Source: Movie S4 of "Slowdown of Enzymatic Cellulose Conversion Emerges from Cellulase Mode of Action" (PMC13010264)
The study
The authors use time-lapse atomic force microscopy (AFM) in liquid to follow single fibres of bacterial cellulose (from Komagataeibacter xylinus) lying on graphite (HOPG) while enzymes act on them. They compare free fungal cellulases (Trichoderma reesei) with the cellulosome, a stable multi-enzyme complex from Clostridium thermocellum.

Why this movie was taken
It is one of two listed movies of a fibre exposed to the cellulosome; this one covers several 'elementary units' (ordered nanodomains) along one fibre. There are no cells and no fluorescent markers. It is a single panel of AFM height: false colour runs from dark (low) through blue and orange to white (high), over 15 nm. Scale bar 100 nm. The printed clock (h:min:s) runs from 00:00:00 to 01:26:19 over 17 frames, about 5 min apart on average.

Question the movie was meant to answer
How do the height and shape of the fibre change over time with the cellulosome present, and where along it?

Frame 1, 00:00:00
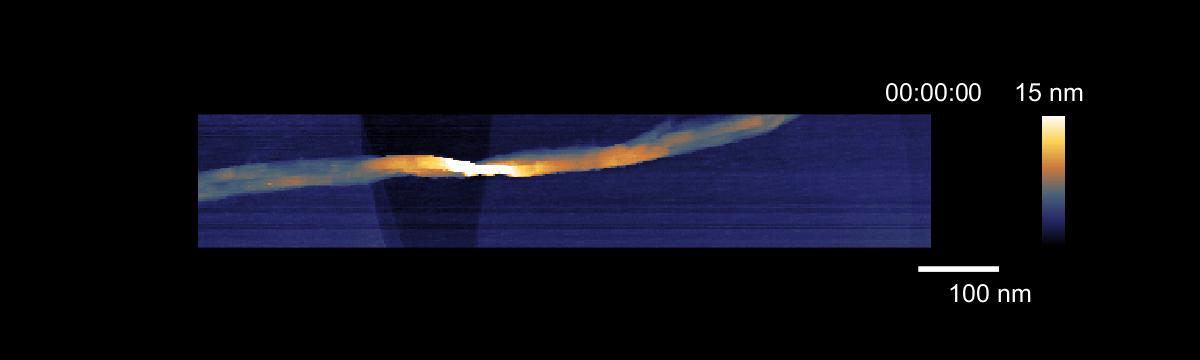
The fibre is a ribbon of bacterial cellulose, made of crystalline microfibrils in which β-1,4-glucan chains pack side by side through hydrogen bonds and stacking. *K. xylinus* spins such ribbons as the chains leave its synthase complexes. The cellulosome that will attack it is known from other work: a scaffoldin carries several different cellulases, docked through cohesin–dockerin pairs, and a cellulose-binding module anchors the whole complex to crystalline cellulose. Endo-acting enzymes cut chains internally and processive ones peel them from the crystal, releasing mainly cellobiose. Holding these activities together should concentrate attack where a complex binds, so the experiment asks whether height is lost locally or evenly, and whether along the fibre's length or from its sides.

At the start the ribbon is continuous across the field, with no gap or obvious pit. Most of it lies flat, about 25–30 nm wide at half height and roughly 4–8 nm tall, but one stretch narrows to about 15 nm and rises to the top of the scale, probably where the ribbon twists onto its edge. In other AFM work on such fibres, chains are least ordered near twists and the cellulosome attacks defects and deformations first (PMC8576811), so this is a likely weak point. It partly overlies a strip of graphite only 1–1.5 nm lower, a few atomic layers, so the fibre need not hang unsupported there. Height varies along the ribbon, consistent with several ordered units, and a slight side strand suggests loose edge packing. No particle can be identified as a cellulosome, so binding is not yet shown.

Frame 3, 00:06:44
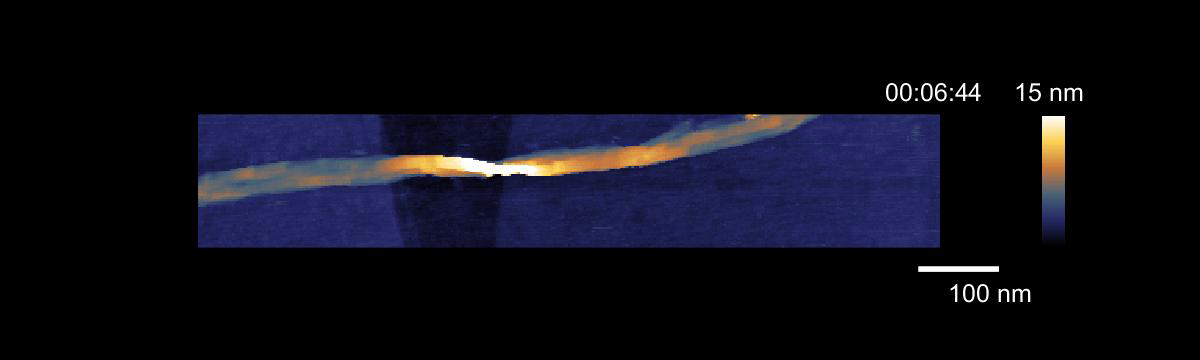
The ribbon has lost no measurable cellulose in these first minutes. It stays continuous, the tall twisted stretch and the lower units on either side keep their places and widths, and the loose side strand is still attached. Most units stand about 0.3–0.8 nm higher above the graphite beside them than at the start. A thin layer of bound protein could do this: AFM of bacterial cellulose with two other cellulose-active enzymes saw a slight early rise, read as binding (PMC5815216). A change in tip force or in scan-line levelling would look the same, so this does not yet show binding.

One small, tall spot now sits on the ribbon's upper edge near where it leaves the field. It is a candidate for a bound cellulosome, but it appears once, at the scan boundary, and could be tip noise. Faint short streaks on the graphite may be loosely held protein moved by the tip.

A lag like this would fit complexes still diffusing in and finding binding sites. Early cutting also cannot be excluded, because removing a few chains from the crystal surface would change height by less than this scale resolves.

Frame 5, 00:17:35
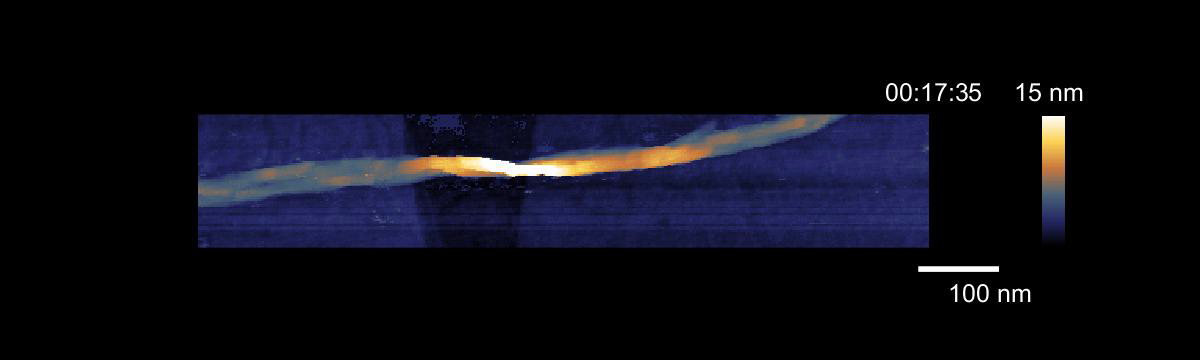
The ribbon still shows no clear loss of cellulose after more than 17 minutes. It has no gap, pit or thinned neck, the tall twisted stretch and its flanking units keep their shape and width, and the loose side strand remains attached. Measured against the graphite beside it, the fibre read highest at about 14 minutes and has now come back to within about 0.6 nm of its starting height. The small rise therefore did not build into a lasting coat of protein, and changes of this size cannot yet be read as binding or cutting.

The tall spot on the ribbon's upper edge did not last, which weakens the case for a firmly bound cellulosome there: it was either a brief visitor or noise. Faint specks on the graphite below the ribbon come and go, as loosely held protein might.

The resistance fits tight crystal packing, which leaves few chains exposed to cutting. Few productively bound complexes would look the same, and these frames cannot separate the two.

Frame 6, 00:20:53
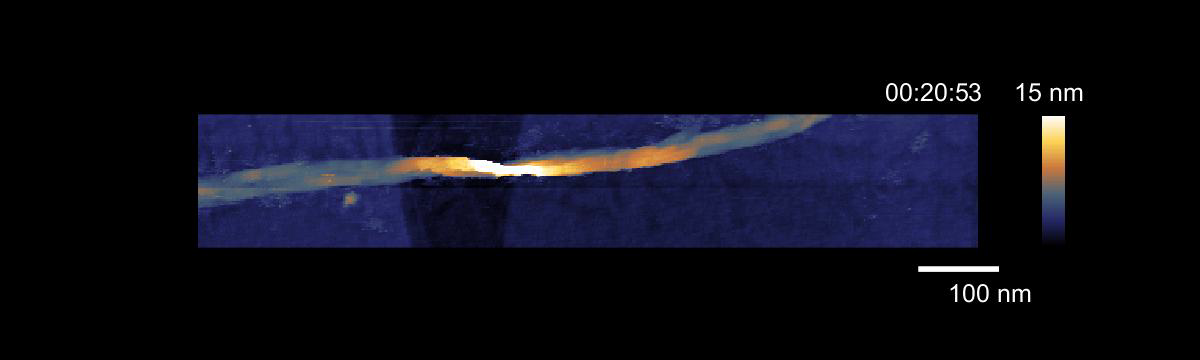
The ribbon still shows no clear loss of cellulose at about 21 minutes, but protein-like material now seems more common around it. A compact particle, roughly 15 nm across and several nanometres tall, sits on the graphite just beside one of the flat units. Its size could fit a compacted cellulosome or part of one, though an aggregate or a shed cellulose fragment would look similar. It lies next to the fibre rather than on it, so it does not show binding. The patchy, streaked material on the graphite, including in the newly scanned area, is probably weakly held protein nudged by the tip.

The whole fibre and the support gap have shifted together, which is drift, not fibre movement. The tall twisted stretch looks slightly narrower and more stepped at its middle. That could be an early loosening between microfibrils or a scan-line offset, and only persistence would make it a candidate attack site.

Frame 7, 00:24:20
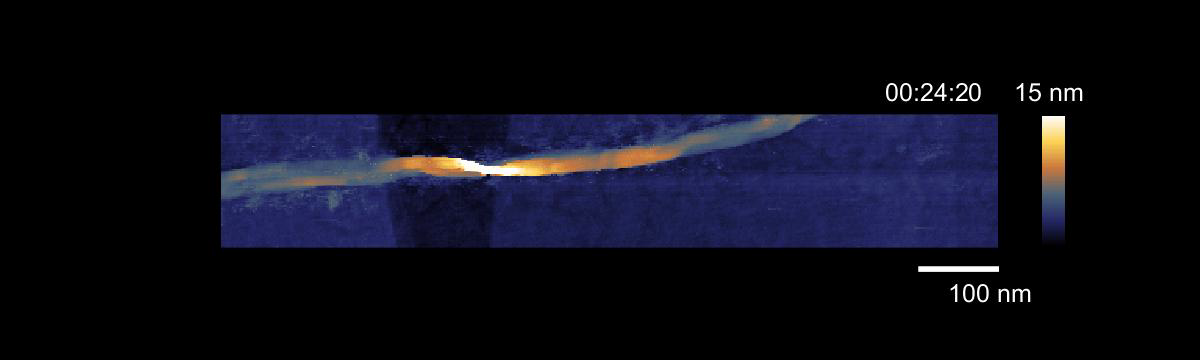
The ribbon has probably begun to lose cellulose, slightly and along much of its length, while it stays continuous. The spanning units, the thick unit beyond the twist and the twist itself now have cross-sections roughly 5–15% smaller than at the start, with the graphite beside them as reference. Each change is close to the scatter between scans, but the units shrink together. Many surface attacks at once would do this. The twisted stretch keeps its height at the top of the scale, and its middle still looks slender; its earlier stepping has smoothed into a slanted neck, so the step was probably a scan-line offset.

Soft material is also gathering along one side of the flat units. A low, ragged patch touches the ribbon's lower edge where only scattered specks lay before, and more specks line the graphite nearby. This is probably protein collecting beside the fibre, though loosened cellulose strands would look much the same. The compact particle noted earlier appears to remain beside its unit, but lower and more diffuse, which suggests a soft or weakly held body rather than a rigid cellulose fragment. The flat units themselves read much as before.

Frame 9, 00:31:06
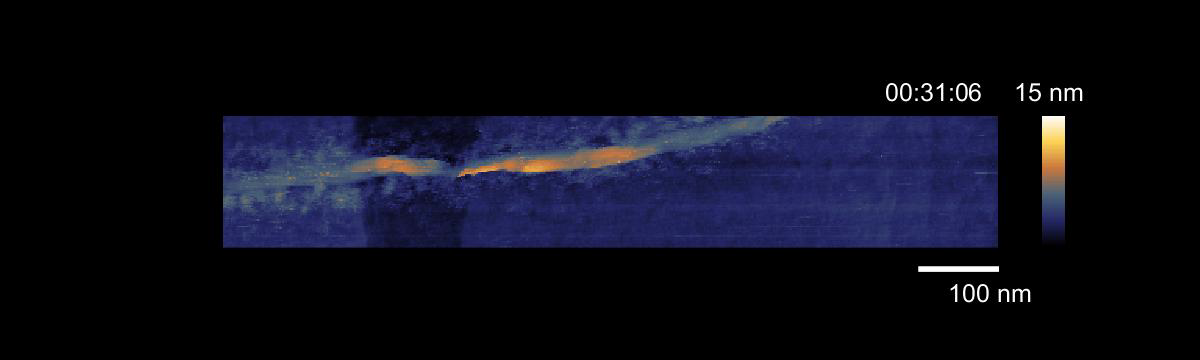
The ribbon has now clearly lost height, most sharply at its twist. At 27:48 the twisted stretch still reached the top of the scale, though slimmer; about three minutes later it is a faint neck only some 3 nm above the support, and the thick unit beside it ends in a thin taper. The support beneath stays about as dark, so this is not a baseline shift. In earlier AFM work the cellulosome cut such fibres across at defects and deformations, and the loosened fibrils could then be moved by the tip, which did not happen without active enzyme (PMC8576811). The same sequence would fit here: cellulosomes probably weakened the twist until it gave way. The ribbon could also have untwisted or settled, and a complete break is not certain.

The flat units on the other side of the low strip erode more gradually: the ridge breaks into specks, then nearly merges with spreading ragged material that now covers much of the graphite below it. That material is probably enzyme mixed with frayed cellulose. The thick unit beyond the neck keeps most of its height, although it too is lower than at the start, so attack is uneven along the fibre but not confined to the neck.

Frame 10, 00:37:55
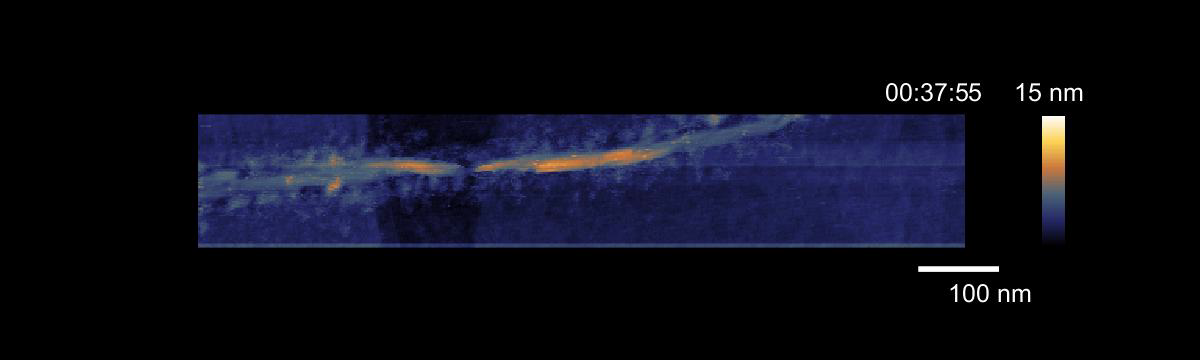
The ribbon keeps losing cellulose on both sides of the neck, and the loss now shows as thinning from the sides as well as lower height. The neck has sunk further, to about 2 nm above the support, so its fall was not a one-scan error. The unit spanning the low strip has slimmed from about 21 to 18 nm at half height and now tapers toward the neck, facing the tapered end of the unit opposite. The support reads slightly darker, which could explain some lost height but not the narrowing. A complete break still cannot be confirmed, because loose specks nearby stand about as high as the neck.

The thick unit beyond the neck has thinned most nearest to it. Its middle remains the tallest part, but it too has slimmed, losing close to a fifth of its cross-section since 31 minutes. Attack is therefore strongest near the exposed ends while also taking cellulose along the unit's whole length, though the freed ends could partly be settling.

Compact tall spots now flank the low, eroded units on the far side of the strip, and ragged material fringes more of the ribbon. These are probably cellulosomes or their clusters mixed with frayed cellulose, but height alone cannot tell them apart.

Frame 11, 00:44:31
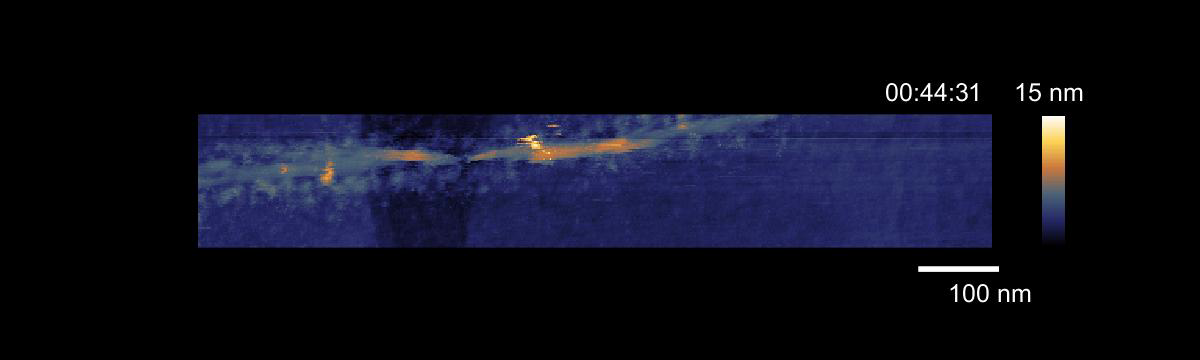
The ribbon goes on losing cellulose along its length, and the neck has probably parted. Over about 10 nm it is no higher than the loose specks on the support around it, so no link can be told apart there, although a few flat-lying chains would be missed. The unit spanning the low strip is lower, and its tallest part is clearly shorter, about 55 nm where it was about 75–80 nm at 38 minutes. The thick unit's middle has lost a little more width and its flanks more height, while the support looks about the same.

A cluster of tall, streaked spots, up to the top of the scale, has appeared on the thick unit's upper edge, where its thinned end meets the taller core. The streaks suggest something moving or being dragged during the scan. Cellulosomes working at that eroding edge would fit, but a lifted cellulose strand or material on the tip would look similar.

On the far side of the strip, one compact spot beside the low units has persisted and grown taller, while its partner across the ribbon has faded. Persistence favours something held at the fibre, probably enzyme, though a resistant cellulose remnant is possible.

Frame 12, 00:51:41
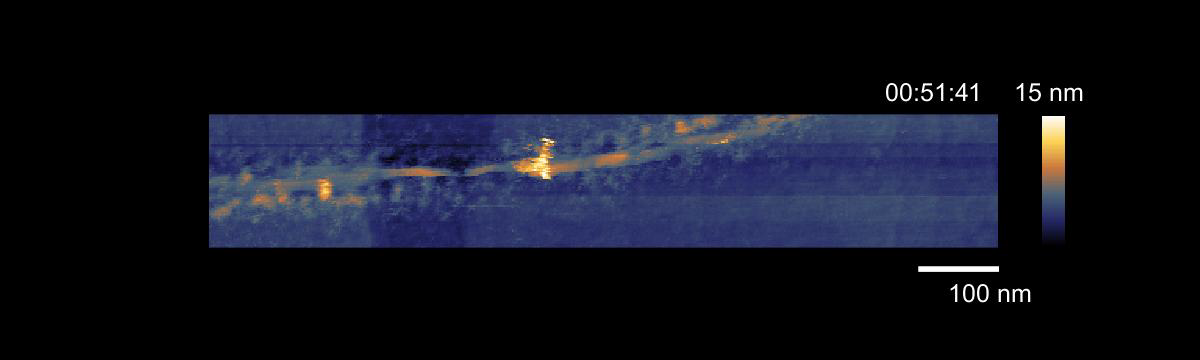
The ribbon is now losing cellulose from its sides and from the ends of its tall stretches. The unit spanning the low strip has narrowed to about 12 nm, and its tallest part has shortened again, to about 45 nm, measured against the support so that the brighter baseline does not count. In the thick unit beyond the neck, the middle keeps its width but is lower, and the ridge around it has dropped more, so the tall stretch is down from nearly 60 nm at 38 minutes to about 40 nm. Chains are therefore going fastest where a tall part meets one already thinned, as exposed edges would allow. The neck is now level with the support over nearly 20 nm, so the ribbon is probably severed there, although a thin residue could be missed.

The streaked cluster on the thick unit has persisted at the same junction and now extends across the ribbon, which makes random tip noise less likely. Clustered cellulosomes probably remain there, though a lifted cellulose strand is still possible. On the far side of the strip, the compact spot also persists, while more raised patches surround the low units: probably enzyme mixed with frayed cellulose. Similar patches beside the thick unit's far end lie partly in newly scanned area, so they need not be new.

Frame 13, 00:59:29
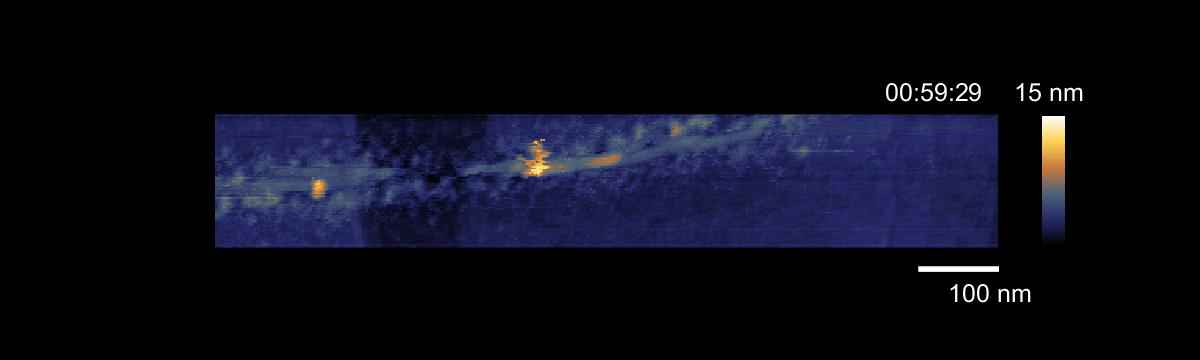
The slender core that spanned the low strip has gone within one interval of about eight minutes, so a second loss has widened the break at the neck. Roughly 60 nm of fibre that stood 3–6 nm above the support has dropped to its level, bringing the empty stretch to about 85 nm, with a blunt stub on one side and the thick unit's tapered end on the other. The whole support reads lower, but the loss remains when height is measured from the support. Slow thinning followed by sudden loss fits a core with few chains left, open to attack from its sides and from its end at the neck. The weakened piece could also have detached whole or been swept off by the tip. Low specks near its former path may be enzyme or fragments.

The thick unit survives as a ridge. Its tall middle, about 35 nm long and 5 nm high, has hardly changed above the support over the same interval, so loss is again uneven along the fibre. The streaked cluster and the compact spot across the break both persist, strengthening the case for held enzyme, though neither is identified.

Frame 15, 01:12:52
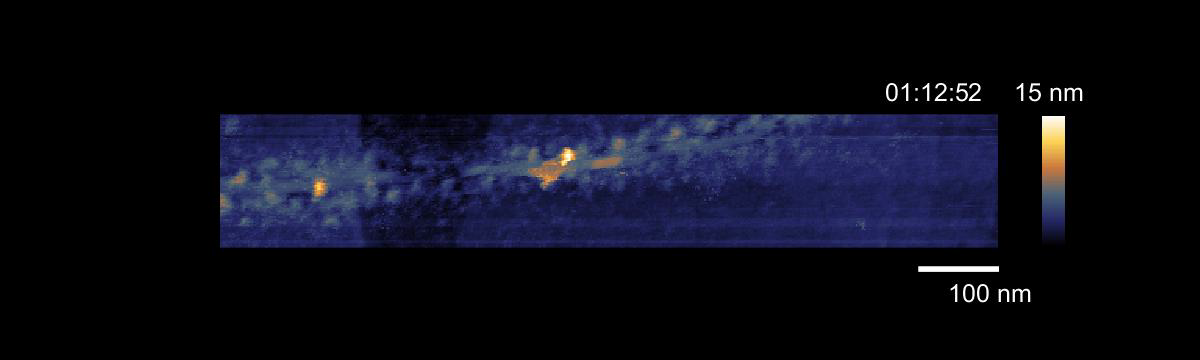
The thick unit is now losing cellulose only slowly, while the material held on it rearranges. The streaked cluster first spread over the ridge and put out a thin, raised tail. It has since become a lower, steadier body with a separate tall spot near where the tail ended. Its edge facing the break has shifted nearly 20 nm toward the tall core, while that core kept its place, so this is not drift. The ridge it uncovered stands about 3 nm high, little lower than before the cluster arrived, and the ridge still visible between body and core has not dropped. The cluster's stay has thus left no measurable pit, which gives no sign of fast cutting beneath it. Other AFM work saw a cellulosome leave a cavity where it had been bound (PMC8576811). The body could equally be a lifted cellulose strand, collapsed or pushed by the tip.

The tall core, about 35 nm long, is only about 0.3–0.4 nm lower than at 59 minutes, close to the scatter between scans. Lumpy patches, probably enzyme mixed with frayed cellulose, crowd the low fibre beyond it and the units across the break, but low, straight ridges still run between them. The compact spot there, about 10 nm tall, persists without visible clearing around it, so being held does not by itself show cutting.

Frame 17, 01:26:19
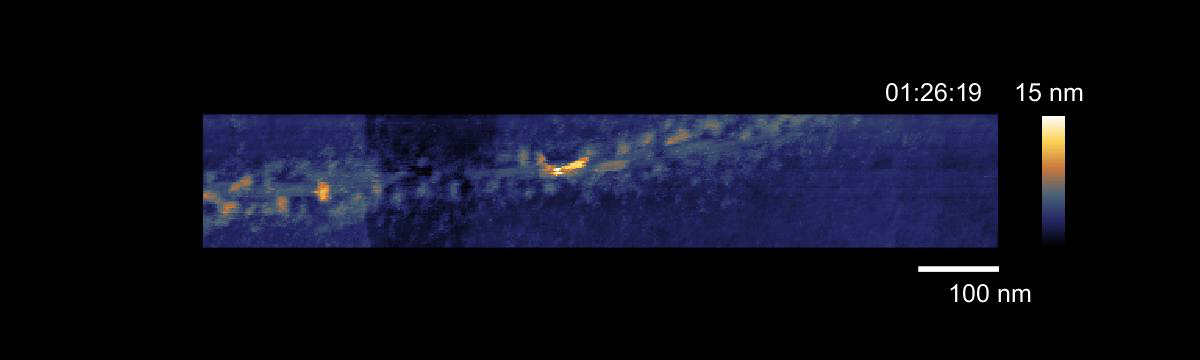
The remaining core loses height slowly, about half a nanometre in 13 minutes, without getting shorter. It still spans about 35 nm at the same place in the thick unit and stands about 4 nm above the graphite. So small a fall is near the limit of what these scans resolve, but it fits removal of chains from the top or sides rather than peeling from an end. The tapered remnant facing the break has faded too.

Beside the core, the held cluster and its tall spot first merged, then drew out into a thin, curved body about 60 nm long, still at the top of the scale. Cellulosomes joined in a chain could do this, but so slender a shape makes a lifted cellulose strand more plausible than before. In other work, fibrils loosened by the cellulosome became mobile and were moved by the tip (PMC8576811).

Raised patches along the outlying fibre have grown taller, probably as protein accumulates, although some at the far end lie in newly scanned area. Low, straight cellulose remnants still run between the patches, one reaching the persistent compact spot. Digestion is therefore incomplete at 86 minutes.

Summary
A bacterial cellulose ribbon is a bundle of crystalline microfibrils, and its tight packing leaves few chains exposed. Cellulosomes should bind it and combine internal cutting with processive release of cellobiose. For about 21 minutes the ribbon kept its form, while soft, protein-like material began to appear beside it. By 24 minutes this was gathering along the fibre, and most units had begun to slim slightly. Between 28 and 31 minutes the tall twisted stretch collapsed to a low neck. By 38 minutes the flanking units were thinning from their sides, and from about 44 minutes no link across the neck could be told from loose material. The slender unit spanning the low strip vanished by 59 minutes, leaving about 85 nm empty. The thick unit beyond kept a core about 35 nm long, which fell from nearly 8 to about 4 nm, quickly at first and then slowly. Lumpy material, probably enzyme mixed with frayed cellulose, crowded the outline, though low, straight remnants persisted. A lag in productive binding, then erosion from exposed surfaces and a cut at a weak point, would explain this course, but no particle was identified as a cellulosome.

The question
The movie answers in large part. Height and width changed little until about 21 minutes (00:00:00, 00:20:53), then fell unevenly. Measured above the support, the volume of the twist, spanning unit and core together was down about a tenth at 00:24:20, a half at 00:31:06 and more than four fifths at 00:59:29, then changed little. The twisted neck dropped first, units narrowed from their sides (00:37:55, 00:51:41), and the break at the neck widened suddenly (00:59:29). The core lost both height and width, and its tall stretch shortened until about 00:59:29, then kept its length (01:12:52, 01:26:19). Loss was therefore lateral, vertical and, at the neck, across the fibre. Earlier work found that the cellulosome mainly cuts across fibres while free cellulases thin them (PMC8576811); this ribbon shows both patterns. A companion cellulosome movie with the same clock also holds its height to about 24 minutes and declines from 28, so the lag is not peculiar to this stretch. Adsorbed material raises the low units, the twist is clipped at the top of the scale, and the enzyme's arrival is not marked. No enzyme-free movie is available here, so tip damage and detachment cannot be excluded.

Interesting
First, the ribbon failed at its twist. Disordered chains there may invite cutting, as earlier work found (PMC8576811), or the tip may break a fibre once weakened. The low strip beneath is only 1–1.5 nm deep, so poor support is a weaker explanation. The location is certain, the cause is not. Comparing twisted and flat stretches, with and without enzyme and at several tip forces, would separate these.

Second, a compact body stayed beside the low units from about 38 minutes without visible clearing around it, and the cluster on the thick unit moved aside without leaving a measurable pit. Either could be stalled or non-productively bound cellulosome, or cellulose. I am confident they persist but not what they are. Labelled and catalytically inactive complexes, with correlated fluorescence, could tell.

Third, the material on the thick unit changed from a streaked cluster to a thin, curved body. It may be a lifted cellulose strand or joined cellulosomes. I lean weakly toward a strand. Faster, gentler AFM and a wash that removes protein would test this.

